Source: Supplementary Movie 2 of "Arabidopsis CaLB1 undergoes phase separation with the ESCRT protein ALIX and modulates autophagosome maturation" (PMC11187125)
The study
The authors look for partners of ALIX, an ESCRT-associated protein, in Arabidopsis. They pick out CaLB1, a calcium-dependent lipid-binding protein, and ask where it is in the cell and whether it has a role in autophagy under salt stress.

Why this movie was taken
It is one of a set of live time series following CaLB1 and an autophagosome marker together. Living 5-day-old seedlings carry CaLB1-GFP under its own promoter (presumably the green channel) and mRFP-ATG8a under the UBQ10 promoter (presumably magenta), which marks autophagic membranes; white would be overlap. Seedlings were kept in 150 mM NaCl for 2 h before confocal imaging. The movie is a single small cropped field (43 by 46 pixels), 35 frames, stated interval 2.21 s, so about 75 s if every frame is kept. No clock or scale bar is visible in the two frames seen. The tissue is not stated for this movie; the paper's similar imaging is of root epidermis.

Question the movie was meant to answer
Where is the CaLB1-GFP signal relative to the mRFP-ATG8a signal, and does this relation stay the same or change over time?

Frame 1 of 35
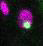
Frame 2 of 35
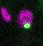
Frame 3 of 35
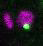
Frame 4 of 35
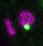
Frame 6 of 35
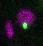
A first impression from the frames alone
CaLB1 loses ATG8a overlap well before it moves away from the body. Seen: CaLB1 starts with strong mRFP-ATG8a signal within it. That signal is nearly gone by about frame 17, while the spot keeps its spacing and largely moves with the body. The spacing widens only from about frame 27. Inference: dissociation may have two steps, with CaLB1 leaving the ATG8a-bearing membrane but staying tethered beside it before it moves off. A tether such as a contact site or a docked endosome would explain the interval. Tilt of the body, bleaching of mRFP or shared local flow could produce much of the same pattern in a single plane, so the order is better supported than the cause.

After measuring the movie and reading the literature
Apparent early loss of overlap is mostly fading
In one pair, a green protein spot seems to lose its red partner signal before moving away, but the whole red body fades at nearly the same rate, so this movie does not show a two-step release, although a partial early loss cannot be ruled out.

The tests that would decide this, z-stacks, single-label leakage controls and bleaching controls, cannot be run here. There is one pair, in one compressed plane.

CaLB1, a lipid- and ATG8-binding protein, sits as a small spot on the rim of autophagosomes in salt-stressed Arabidopsis. The first reader saw the spot lose its ATG8a signal by about frame 17 and drift away from about frame 27, and proposed release in two steps with a tether between.

The colour change is real. Magenta inside the spot falls from 133 to 43 grey levels between frames 1-6 and 17-22. But the whole body falls from 130 to 46, with nearly the same decay constant (8.4 against 8.2 frames), and the one other body dims in step while in view. So white turning green is largely what a fading red label beside a bright green one would give. Bleaching and loss of focus are not separated.

One measurement goes against a pure fade. Isolated CaLB1 spots in the other two movies carry 23-30 grey levels of magenta with no body under them. Subtracting 23 makes the spot/body ratio fall from 0.84 to 0.44 by frames 17-22, partly recovering later. I therefore modelled the pair with measured positions, fade, leakage and compression in 18 settings. No loss of overlap fitted best in 11, a 25-50% loss in 7, and a near-complete loss in none. At the highest floor a partial loss was best in 5 of 6. Complete early loss is thus disfavoured; partial loss is not excluded.

Spacing does not settle the order. With a fixed body shape it rises from 7.2 to 8.4 pixels by frames 12-16; with a free shape it is nearly steady until frame 31. Late separation, at frames 33-35, appears in both fits. A slow shift or tilt together with fading would give the same pattern.

Neither of the two other movies shows the sequence, but neither tests it strongly. The nearest known result is the source paper: CaLB1 disappears from 11.1% of 36 autophagosomes, and this movie is captioned as dissociation. Supplementary Fig. 5c,d sorts events but plots no overlap against distance. No tether or endosome marker is present, so the cause is untested; the authors conclude that CaLB1 is not stably on endosomes.

Verdict for this one pair: early colour loss mainly fading; late separation real and already reported; two-step release unsupported, about 8% likely.

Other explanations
(a) Gradual outward shift or tilt that lowers overlap as spacing grows, adding to the fade: fits the 1.3 px drift of the fixed-shape fit and the floor-corrected fall; against, the free-shape fit has little early drift. About 45% as a contributor (not exclusive of the main explanation). 
(b) True two-step release, overlap lost first and spot held near: for, corrected ratio drops by f17-22 with about 1 px or less of drift, and 7 of 18 model settings prefer a 25-50% loss; against, full loss is best in 0 of 18, and the corrected ratio partly recovers at f23-31. About 8%. 
(c) Tether being a contact site or docked endosome: no marker, so untested; the authors conclude in the review file that CaLB1 is not stably and abundantly on endosomes. Under 5%. 
(d) Codec and leakage effects: seen as colour blocks and dark fringes and false magenta in isolated spots; certain to contribute, but not the cause of the threefold fade.

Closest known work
PMC11187125 (source, opened): nearest; reports and captions this same dissociation, but not the order of overlap loss and movement. PMC9584626 (opened, passages): CFS1 moves with ATG8 in salt-treated Arabidopsis roots and partly overlaps VPS23A; similar joint movement, no timed loss of overlap. PMC12707062 (opened, passages): review of plant condensates, membrane wetting and CaLB1; no such sequence in passages read. PMC7871415 (not opened, abstract): bleaching in time series and its correction. PMC6054611 and PMC10063618 (not opened, abstracts): ESCRT in autophagosome closure. Left as new: only the claimed order, which is not established.

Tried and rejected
First script stopped on an empty mask after showing no repeated frames. Edge gap from the free-shape fit wandered between -3.6 and +0.6 px, too unstable for timing. Axial profiles: spot-side magenta exceeds the opposite pole at the rim (t = +6 to +9 px) in most epochs, exceptions at f23-27, f28-31 and f32-35; confounded by leakage and a lopsided body. First forward model with one chosen leakage (10%, quality 90) predicted 46 versus 45 observed at f17-26, but at 15% it predicted 56, and full loss 32, with 45 in between; replaced by the 18-setting test. Movie 1 lower pair usable to about f6, second body in the main movie to about f9.

